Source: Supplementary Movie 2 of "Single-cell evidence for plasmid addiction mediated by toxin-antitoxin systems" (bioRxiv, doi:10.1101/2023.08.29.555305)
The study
The authors use an arabinose-inducible I-SceI enzyme to cut a mini-F plasmid inside Escherichia coli (MG1655 background), and film single cells to test what toxin-antitoxin systems carried on that plasmid do. In the ccd system, CcdB is a toxin that poisons DNA gyrase and CcdA is its unstable antitoxin.

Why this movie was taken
It belongs to the live imaging of induced curing. The frames are labelled ccdAB, so the cells should be FN053 with pSce and the ccd-carrying plasmid pNF04ccd; the text cites this movie number beside the empty-plasmid control, so the match rests on file name and label. Single panel: phase contrast (grey) overlaid with SopB-mNeongreen (green; foci mark the plasmid), HU-mCherry (red; chromosome) and sulA-bfp (SOS DNA-damage reporter; probably the fire colour scale, dark/purple low to yellow/white high). Cells are in a microfluidic chip perfused with arabinose medium. One frame per 15 min; printed clock 0 to 16 h. Scale bar length not stated.

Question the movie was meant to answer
How do growth, division, cell shape and the reporter signals behave over time when curing of a ccd-carrying plasmid is induced?

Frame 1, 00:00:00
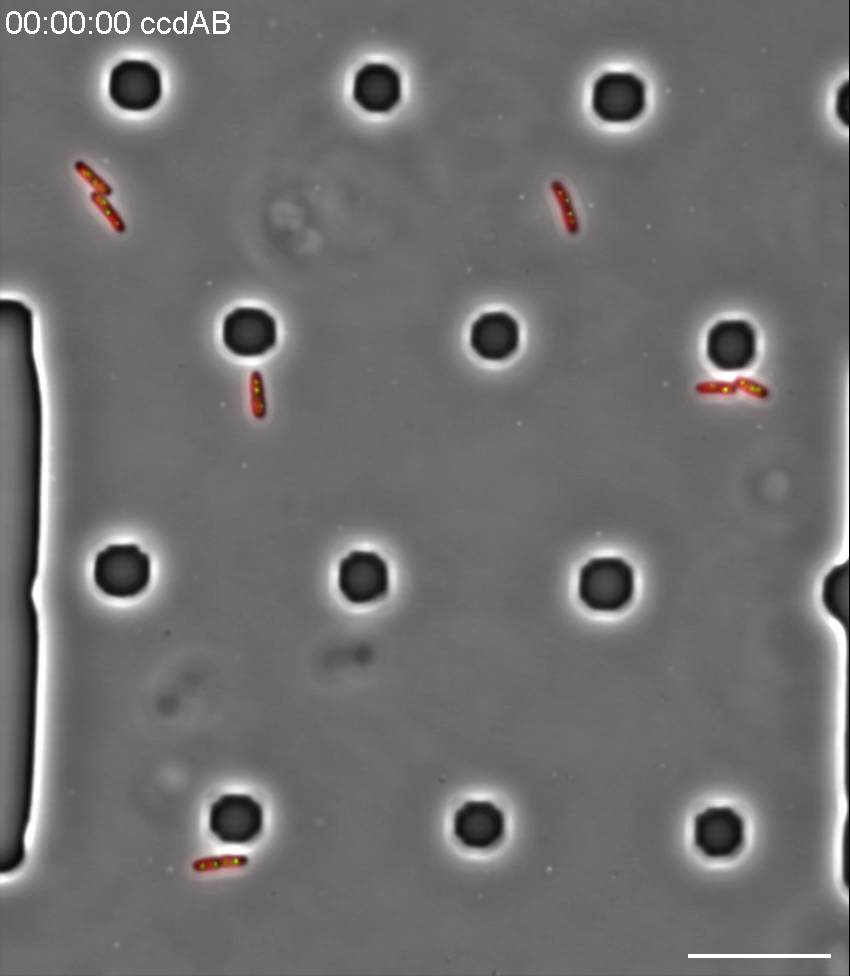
These E. coli cells still carry their ccd plasmid and look healthy: seven short rods, single or in end-to-end pairs that have probably just divided, sit among the chip's pillars. SopB-mNeongreen forms about two or three foci along most cells. SopB binds the plasmid's centromere, and the Sop system normally spreads the few mini-F copies so that each daughter inherits at least one; a focus may hold more than one copy. HU-mCherry marks the chromosome along much of each cell, and the sulA reporter gives no obvious high signal, so the SOS response appears to be at baseline.

While the plasmid is present, CcdA is continually made and neutralises CcdB. Arabinose should now induce I-SceI, which cuts the plasmid; linear DNA is typically degraded by RecBCD. Known biochemistry predicts that Lon then removes CcdA faster than it can be replaced, freeing CcdB to trap gyrase on DNA. The resulting breaks would activate RecA and SOS, and SulA would block FtsZ, so cells could keep elongating without dividing.

The experiment tests whether this happens, when, and in how many cells. Loss of foci should report curing, while cell length, nucleoid layout and sulA-bfp report its consequences. None of these has visibly changed yet.

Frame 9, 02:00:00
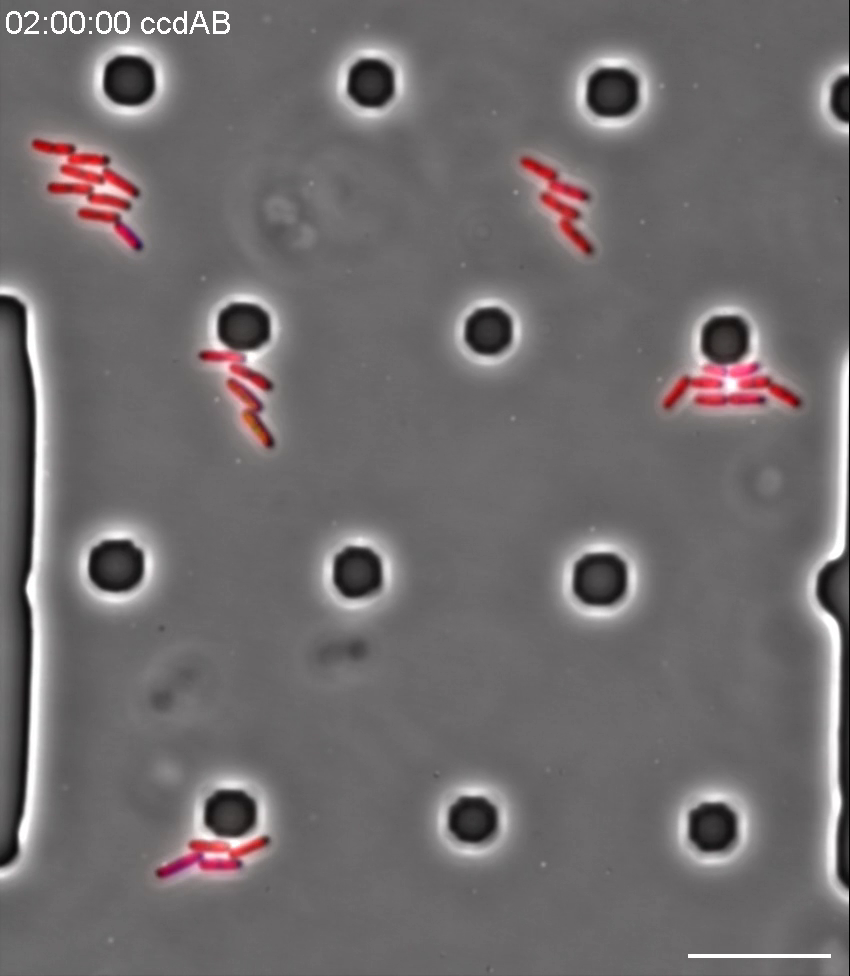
Most cells appear to have lost their plasmid but are still growing and dividing. SopB-mNeongreen foci stay bright until 00:30, then disappear from most cells by 00:45 to 01:15, leaving a diffuse haze that fades. This is expected if I-SceI cuts the plasmid and the cell degrades the linear DNA, leaving SopB no centromere to cluster on. Loss is uneven: in the mid-left group, the cell farthest from the pillar keeps a focus until about 01:15 and a strong SopB haze at 02:00, so it has probably lost its plasmid later or kept a copy.

The seven founders are now about 28 short rods, two divisions each. Division therefore continues after the foci disappear, perhaps because inherited CcdA still restrains CcdB.

The sulA reporter begins to rise at about 01:15 to 01:30 in the bottom and right groups, roughly half an hour after their foci vanish, and by 01:45 in one upper-left cell. This fits CcdB beginning to poison gyrase, but RecA loaded on the cut plasmid could also trigger SOS: in the companion empty-plasmid movie one cell is likewise sulA-positive by 02:00. Reporter maturation adds delay. No cell is filamentous yet, so any SulA block on division is not yet evident.

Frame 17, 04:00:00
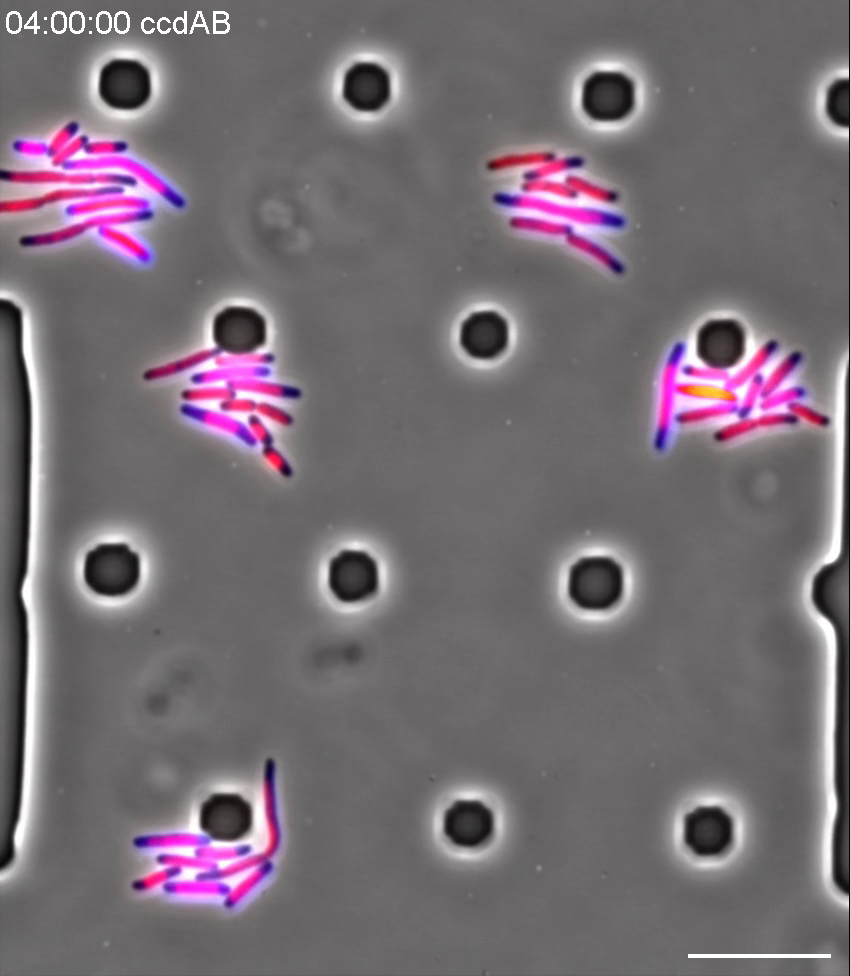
The CcdB phase now appears to be under way: many cells keep growing while division fails. The area occupied by cells about triples between 02:00 and 04:00, much as it does over the same time in the companion empty-plasmid movie, yet cell number rises only from 28 to nearly 50, whereas in the empty-plasmid movie it more than triples. The sulA reporter rises in all five groups, and several cells reach about three times the length of the short rods. SulA blocking FtsZ probably explains this. Because most empty-plasmid cells stay short and weakly induced after the same cut, gyrase poisoning is a better explanation than the cut itself, though reporter persistence contributes.

In many elongated cells HU-mCherry retreats from the poles, leaving DNA-poor ends filled with reporter. Poisoned gyrase probably impairs chromosome replication and segregation while the envelope still extends.

The response is uneven. Some lineages still divide. The late-curing mid-left cell loses its SopB signal by 02:45; its descendants include short, weakly induced cells, consistent with a delayed start.

One right-group cell turns distinctly bright after 03:30, stepping up through the sulA reporter's scale frame by frame with no SopB signal left, so it is most probably expressing sulA very strongly.

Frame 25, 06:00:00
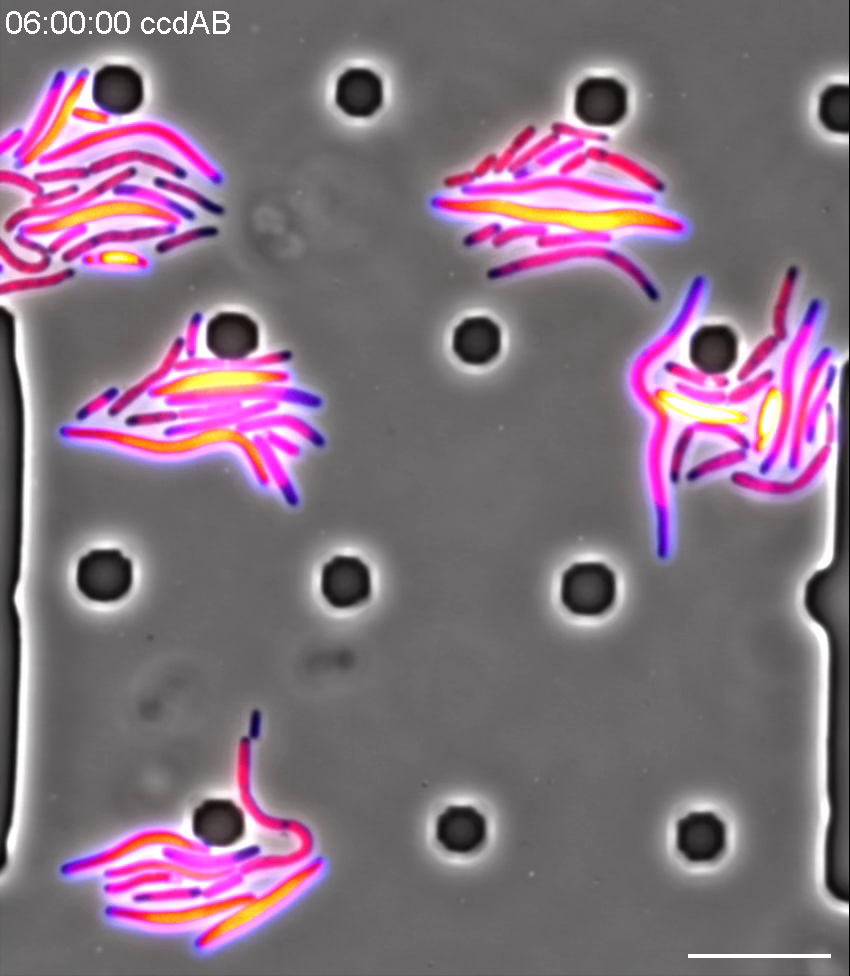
The ccd response has deepened and split the population: the most affected cells keep building envelope without dividing, while others still produce short daughters. The longest right-group filament about triples its length, and the upper-right one about doubles, consistent with SulA still restraining FtsZ. Division is not abolished, however. By 05:45 the long bottom-group filament releases a short end cell with little visible HU-mCherry, so septation over a DNA-poor pole has probably made a nearly chromosome-free daughter.

The intense sulA signal first seen in one right-group cell appears in a neighbour by 04:45 and then in some cells of every group, rising gradually as expected for accumulating reporter. Several of these cells widen, and a short upper-left one barely elongates, suggesting that growth is failing in some of them.

The first signs of cell death appear. At 05:00 the DNA-poor pole of a short cell beside the upper-left pillar abruptly loses its reporter and turns pale, while the rest of that cell stops lengthening. From 05:30 an upper-right cell shortens by about a fifth and a pale gap opens between its body and its DNA-poor end. Both suggest that the envelope or cytoplasm is failing locally.

Weakly induced cells beside the filaments still divide, notably in the upper-right group and among the long upper-left cells. They may contain less active CcdB or repair its damage better.

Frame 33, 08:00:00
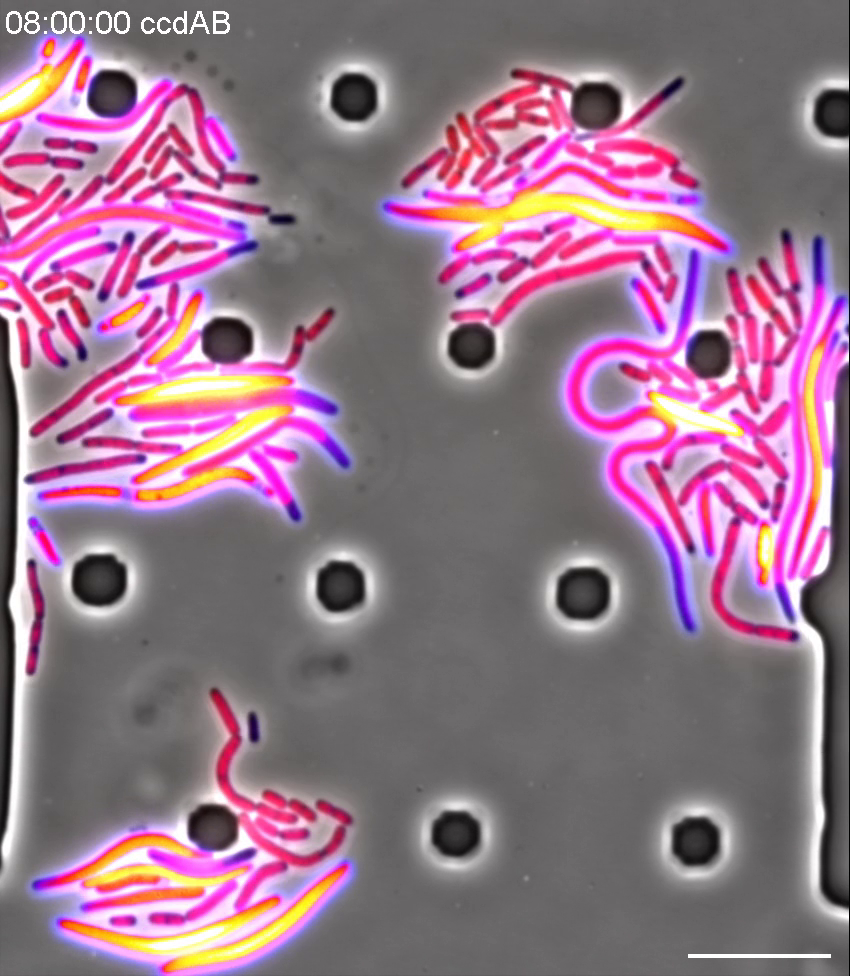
The population is now recovering in part: weakly induced lineages multiply quickly, and some filaments resume division. In the right, upper-right and upper-left groups, cell number roughly doubles or more, mostly through short rods with HU-mCherry along much of their length and little sulA reporter. With no clear SopB foci returning, this probably reflects CcdB being diluted by growth, with no plasmid to replace it, and gyrase damage being repaired; hidden plasmid retention cannot be excluded.

Moderately induced filaments shed short cells from their ends, and the curved bottom filament also yields several short rods, so their division block was reversible. One short cell shed by the lower upper-right filament at 06:30 is weakly induced at first, but its sulA reporter climbs from about 07:15, so release by division does not end the damage.

Strongly induced cells sometimes divide but do not resume growth. The bright mid-left filament splits in two by 06:30, and its shorter half does not lengthen afterwards. The long right-group filament doubles in length again, buckling into a loop without visible septation, its poles still DNA-poor. The two brightest right-group cells barely elongate, suggesting growth arrest. The short end cell released in the bottom group has not grown, supporting its being nearly chromosome-free; a similar DNA-poor cell leaves an upper-left filament by 08:00.

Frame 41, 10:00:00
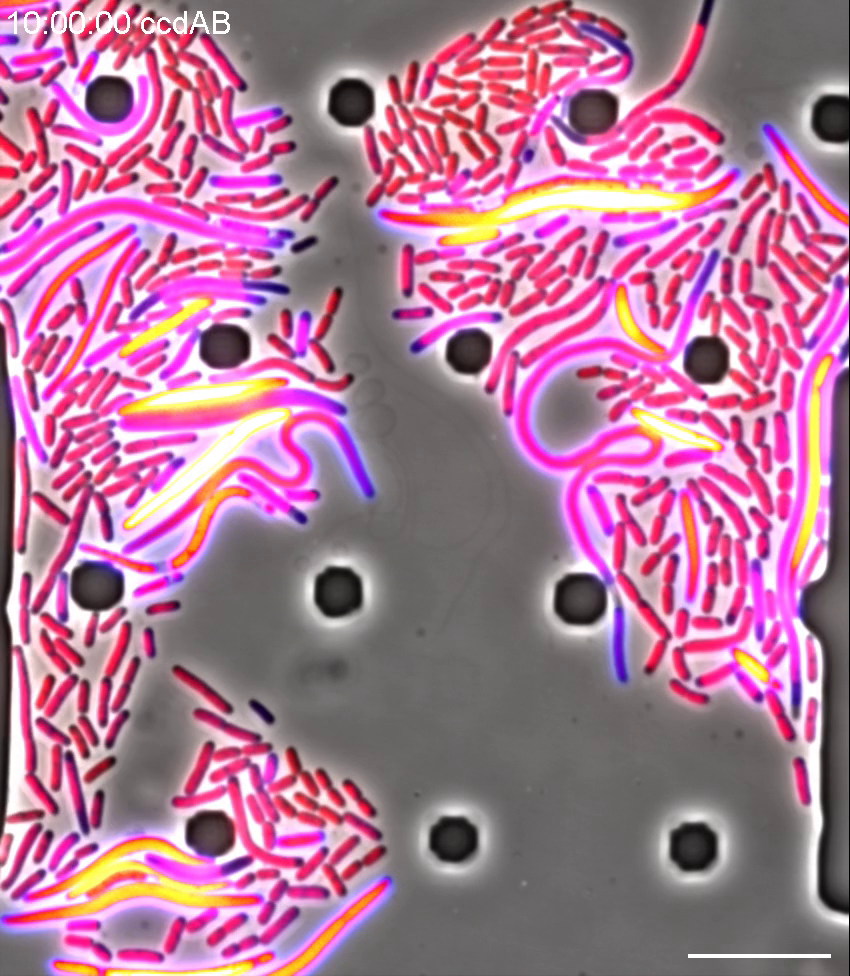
The recovering lineages now dominate, while the strongly poisoned cells fall behind. Visible cell number more than doubles, mainly through short, weakly induced rods that carry compact, often paired HU-mCherry nucleoids. Replication, segregation and division are therefore probably coordinated again, and no clear SopB foci return. Their growth joins the right and upper-right groups and fills the channel along the mid-left wall.

Moderately induced filaments keep resolving: the curved one below the upper-right group divides by 08:45, and those at the ends of the right and bottom groups break into short rods. A bright right-edge filament also septates, with a short end segment set off by 08:15, so high reporter does not rule out division.

The brightest cells barely lengthen, and the looped filament grows much more slowly. Its DNA-poor tail now fails. At 09:15 a middle compartment of the tail loses its reporter while the tip beyond it keeps it, with a sharp edge between them; by 10:00 that compartment is pale and the tip hangs as a separate piece. Septa had therefore probably closed off the tail before one compartment leaked its contents, sparing the main body.

SOS can still intensify late. The short cell between the two right-hand groups, weakly induced when shed, is strongly sulA-positive by 08:30 and elongates, perhaps from residual gyrase damage.

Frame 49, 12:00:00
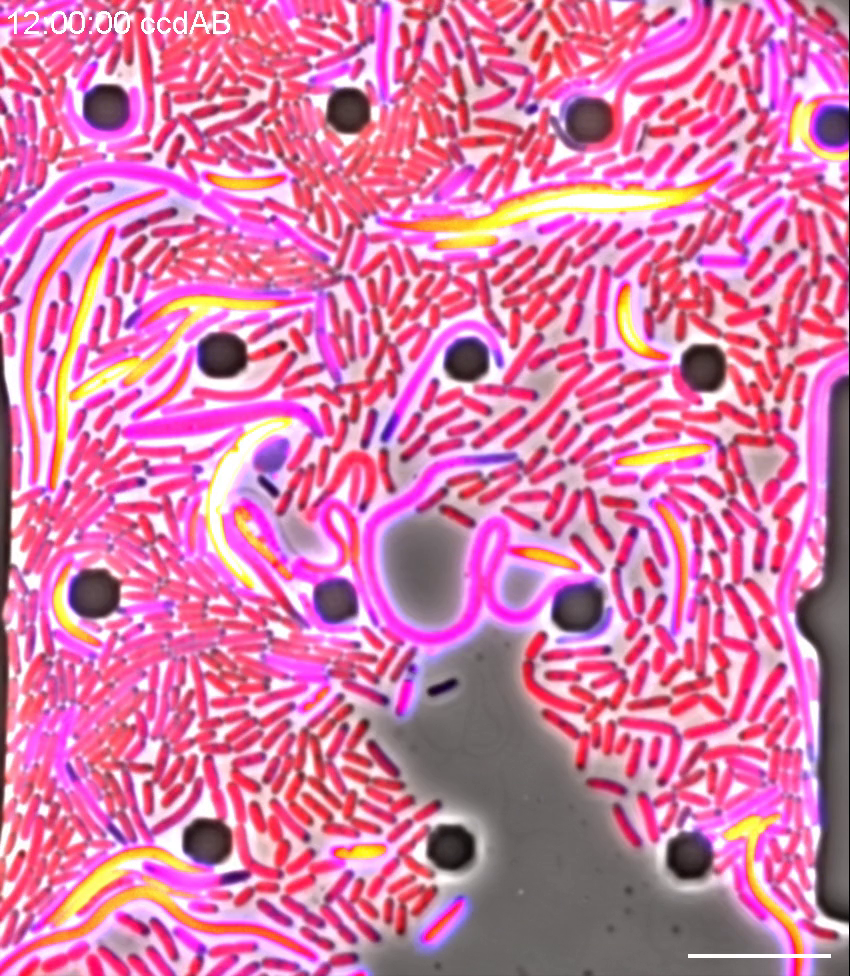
The plasmid-cured, recovering lineages now nearly fill the chamber, while poisoned cells follow several different courses. Short rods with weak sulA signal and compact, often paired HU-mCherry nucleoids multiply rapidly, and no clear SopB foci return. This fits continued CcdB dilution and gyrase repair.

SOS filamentation still advances elsewhere: two adjacent upper-left filaments lengthen markedly, one at least doubling, while their sulA reporter rises. Damage therefore probably persists or arises anew in some lineages. By contrast the looped filament has stopped elongating: it is pushed and recoiled by its neighbours, but its main body stays about the same length. The longest bright upper-right filament and the bright right-group cells also hardly lengthen, consistent with lasting growth arrest.

Some poisoned cells now lyse. In the S-shaped mid-left filament a middle segment goes dark by 10:30 to 10:45 while both flanks keep their reporter, then becomes a pale, empty envelope by 11:15, so septa had probably isolated it. Between 11:15 and 11:30 the broad, very bright cell above it loses nearly all its reporter at once, leaving a dim ghost; by 11:45 a dim, rounded body lies nearby, probably its remnant. Such a sudden loss points to membrane failure.

A small HU-poor cell nearby drifts without obvious growth, probably another nearly chromosome-free daughter.

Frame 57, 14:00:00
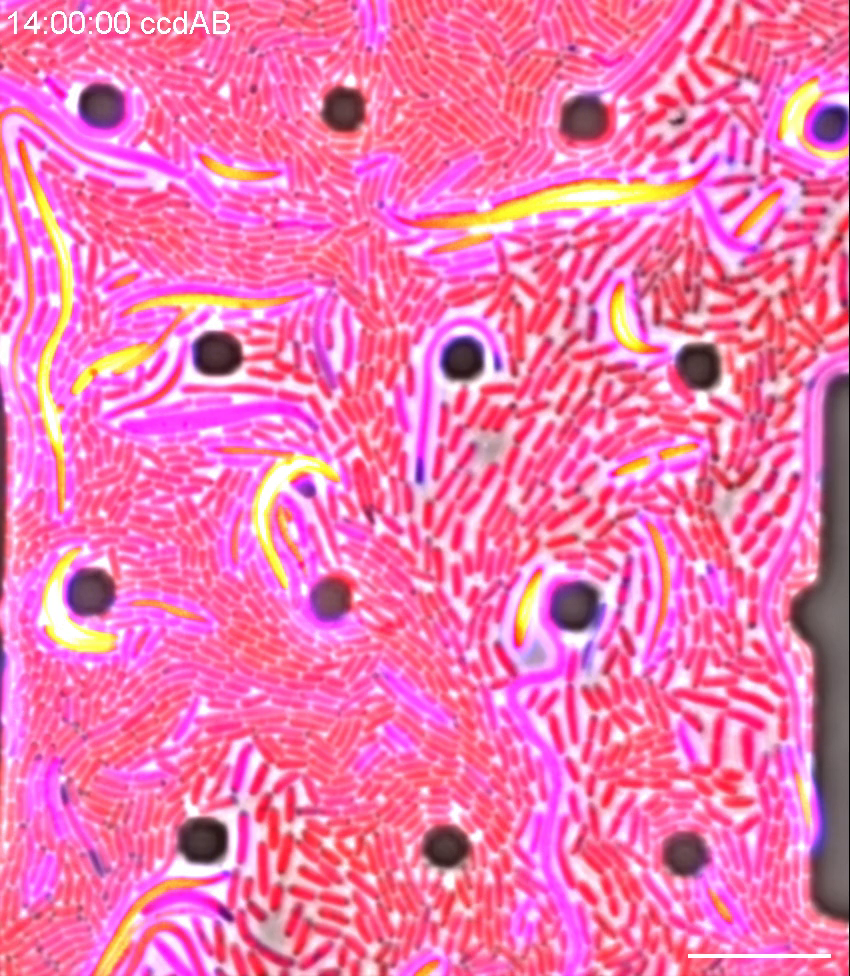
The plasmid-cured, recovering lineages now fill the chamber, so the remaining ccd-damaged filaments become a small minority of cells. The last gap closes between 12:15 and 13:15, filled mainly by short, weakly sulA-positive rods with clear HU-mCherry nucleoids and no clear SopB foci. In the tightest regions the rods look smaller, perhaps because crowding has begun to slow their growth.

The coiled filament unfurls by 12:45 into a long strand. Its free end is carried out of view, but its other end stays hooked at the lower-right pillar, from which it still trails at 14:00. Neighbours pushing on it, perhaps helped by flow, probably explain this better than elongation, since its length had stopped increasing; the visible part still shows no clear septum.

SOS has not ended everywhere. The curved cell at the left pillar widens and its sulA reporter intensifies, while a thin cell beside it becomes more strongly induced, suggesting persistent or new DNA damage. The brightest upper-right filament barely lengthens, consistent with continued arrest. One bright cell between the right-hand pillars, its reporter already fading, appears split at 14:00 into two end-to-end segments, probably a delayed division, although separation of its contents inside one envelope is also possible.

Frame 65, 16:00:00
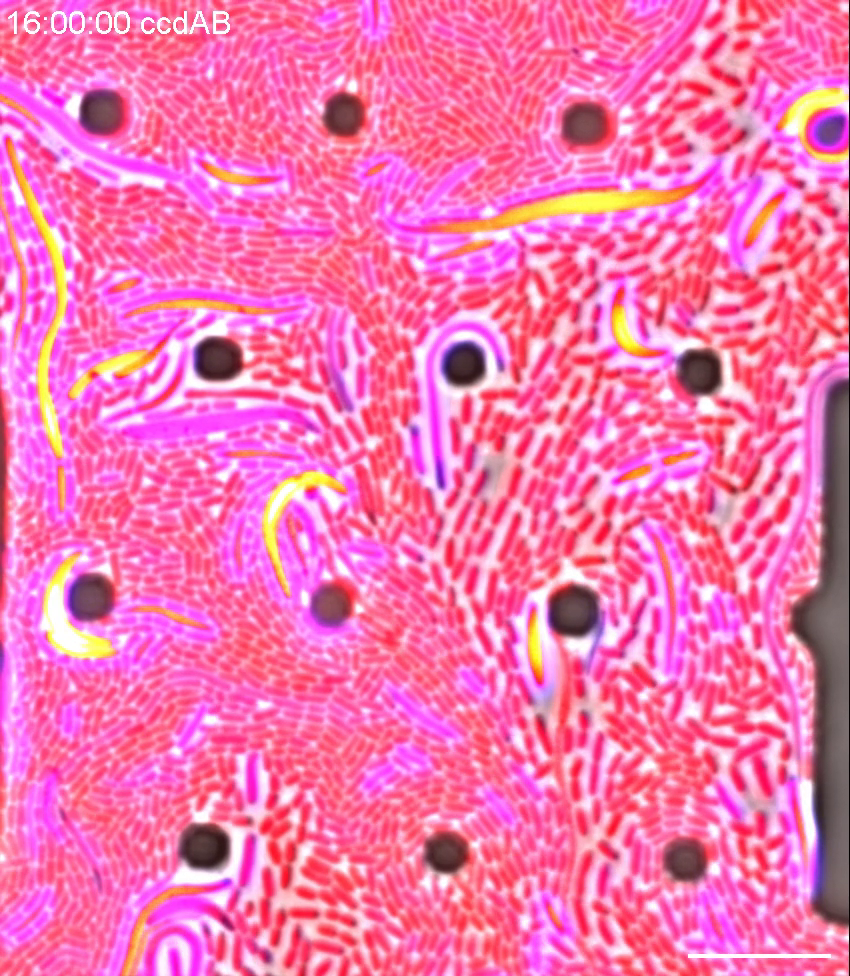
The plasmid-cured population has reached a crowded end state in which short, dividing lineages prevail and ccd damage persists in a few filaments. Rods with clear HU-mCherry nucleoids and no clear SopB foci pack the chamber and look shorter, now including those on the right. Nutrient limitation or pressure from neighbours probably lets division outpace elongation.

Lysis continues among the damaged cells. Between 14:30 and 14:45 the once-looped filament trailing from the lower-right pillar loses its sulA reporter along its whole visible length in a single interval, yet a faint HU-mCherry trace stays on the same path. The filament therefore probably ruptured where it lay, releasing soluble reporter while HU stayed bound to its DNA.

SOS signal seems to be easing in several survivors: it weakens in the filament just above the mid-left pillar, the arc beside the lower-right pillar and, late, the long upper-right filament. Because these cells barely lengthen, dilution by growth cannot easily explain this; reporter turnover, bleaching or declining metabolism could. The curved cell at the left pillar stays intensely induced without lengthening, consistent with arrest.

The long left-wall filament cuts off a short end segment by 14:30, another late division despite strong induction.

